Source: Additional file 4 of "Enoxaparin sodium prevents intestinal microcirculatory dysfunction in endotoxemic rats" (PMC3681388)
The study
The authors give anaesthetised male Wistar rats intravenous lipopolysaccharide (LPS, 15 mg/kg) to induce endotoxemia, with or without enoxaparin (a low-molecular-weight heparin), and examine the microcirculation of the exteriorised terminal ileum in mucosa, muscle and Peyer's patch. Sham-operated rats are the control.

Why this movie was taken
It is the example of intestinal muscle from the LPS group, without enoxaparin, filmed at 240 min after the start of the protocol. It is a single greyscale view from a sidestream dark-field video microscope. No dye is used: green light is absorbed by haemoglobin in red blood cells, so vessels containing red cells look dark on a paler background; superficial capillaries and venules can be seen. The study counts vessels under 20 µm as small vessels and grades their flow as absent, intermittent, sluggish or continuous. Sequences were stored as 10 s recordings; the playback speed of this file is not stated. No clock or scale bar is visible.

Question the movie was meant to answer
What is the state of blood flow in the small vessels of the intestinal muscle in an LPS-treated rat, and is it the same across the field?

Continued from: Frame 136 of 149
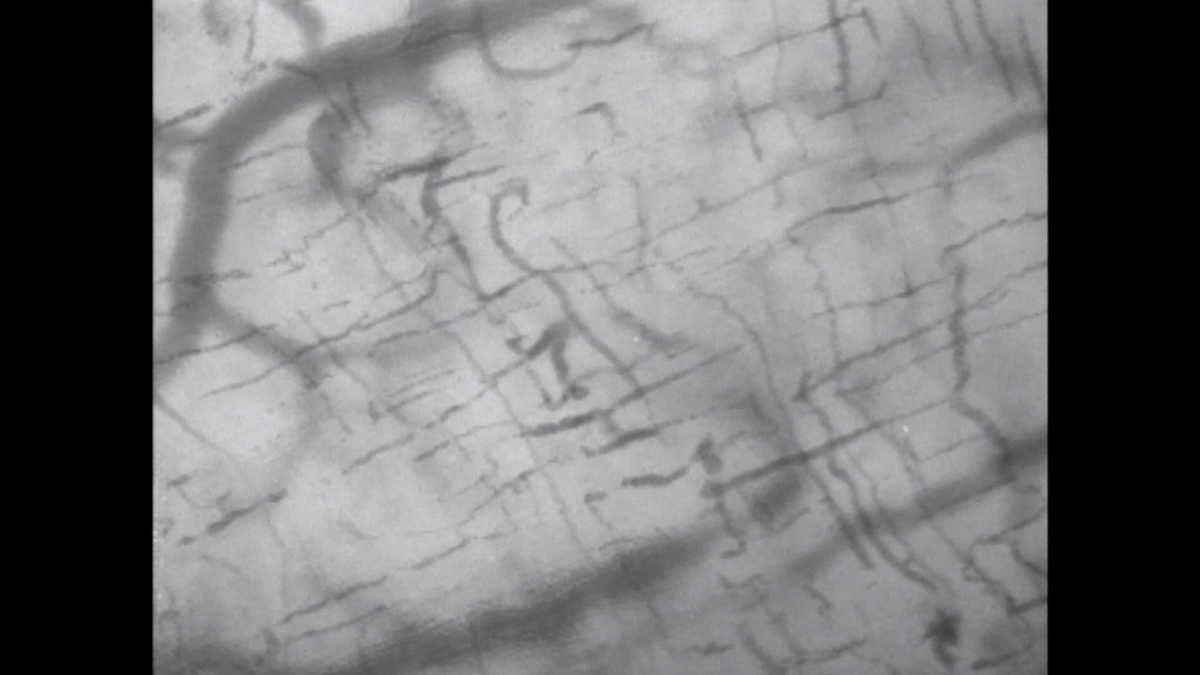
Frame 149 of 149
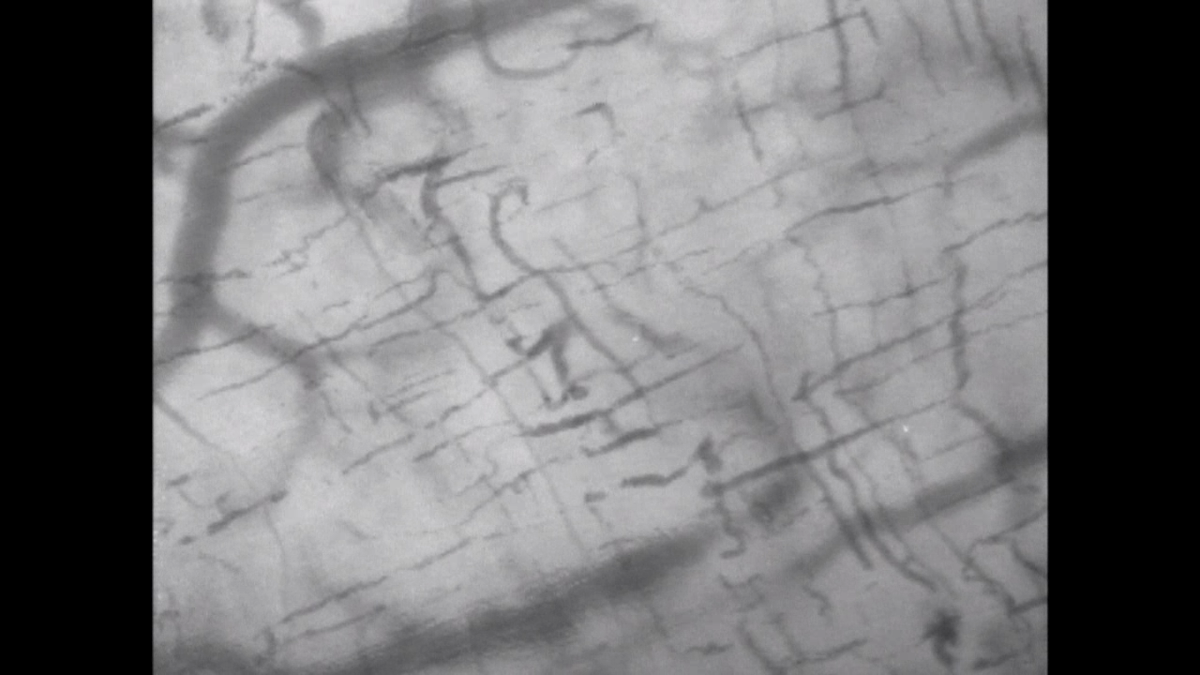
The muscle ends the recording with most of its broken capillaries still stalled, beside a few capillaries that still flow. Around the tortuous vessels and in both fibre directions, the red-cell columns keep their ends and spacing to the last frame. If the file spans the 10 s recording, no restart occurred in that time, so these segments fit absent flow best, though a longer pause is possible.

The creeping capillary makes almost no net progress here: its cells edge forward to frame 138, slip back by 143 and then recover. Between its steps it is sluggish to the point of stopping, so a shorter look could grade it as stalled. The vessel beneath the trunk's fork and the long capillary toward the side loop keep streaming, and the sparse cells in the muscle enclosed by the branch are still moving apart.

Flow is therefore uneven across the muscle, from absent to fast in capillaries a short distance apart. Whether the fast vessels shunt blood past the stalled ones is not shown, because no connection between them is visible. Flow in the blurred vessel and the larger trunks remains undecided, and microthrombi, stiff red cells, closed feeding arterioles or probe pressure could each explain the stalling.

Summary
Capillaries along the two crossed smooth muscle layers normally pass red cells from arterioles to venules, delivering oxygen. At 240 min after the protocol began, most of these capillaries held red cells without visibly moving them, while a few still flowed. Times assume the file spans 10 s. Broken columns kept their ends and spacing from frame 1 through frames 15 (1 s), 44 (3 s), 89 (6 s) and 149 (10 s), with no restart.

Four small vessels of one fibre direction behaved differently. One below the tortuous vessels crept toward the lower trunk, covering about a third of its visible length in 10 s with repeated pull-backs. In the muscle enclosed by the trunk's branch, sparse cells crept apart from one point. A long capillary streamed toward the side loop; a plasma gap crossed most of it in frames 36–38. The vessel beneath the trunk's fork passed plasma gaps toward the trunk's lower limb throughout. A rhythm of about 15 frames runs through the creeping cells, the plasma gaps and a tiny shift of the trunk. It probably reflects breathing or ventilation; image compression would not move cells back and forth.

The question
The movie answers this largely. Flow is absent in many small vessels for the whole recording, sluggish and jerky in at least two, and continuous and fast in at least two, so it is not the same across the field. A vasomotor pause longer than 10 s would look identical to absent flow. Continuous dark capillaries mostly show none of the flicker that red-cell traffic gives in the study's sham and LPS-plus-enoxaparin muscle movies, so many are probably stalled too. Only about 6% of the visible capillary length flickers clearly here, against about 20–40% in the enoxaparin movie and 60% in the sham, where tissue movement inflates the figure.

Flow in the larger trunks and the blurred vessel below the side loop remains undecided; the latter varied no more than the tissue beside it. One movie per group cannot attribute the stalling to LPS, and probe pressure is not excluded.

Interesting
1. Columns are fixed in both crossing sets, but every vessel seen to flow follows one fibre direction, and two neighbours flow in opposite directions. Scattered plugging or locally closed feeders could explain this better than one general fall in inflow. Confidence: high for the pattern, low for the cause. Test: map flow by layer while measuring arteriolar velocity and varying probe and arterial pressure.

2. Stalled red cells sit in short columns separated by stable gaps, whereas gaps in the flowing vessels travel and so are probably plasma. The stable gaps could be trapped plasma, leukocytes, platelet–fibrin plugs or focus loss. Confidence: high that they persist, low about their contents. Test: image labelled plasma, leukocytes, platelets and fibrin through depth.

3. The muscle shows no obvious contraction for the whole recording, while the sham muscle shifts visibly. Rat ileum often generates slow waves every couple of seconds, so this could reflect LPS-induced ileus, oxygen shortage, anaesthesia or tissue restraint. Confidence: moderate for stillness, low for cause. Test: record longer in sham and LPS rats with electrical activity, tension and tissue oxygen.

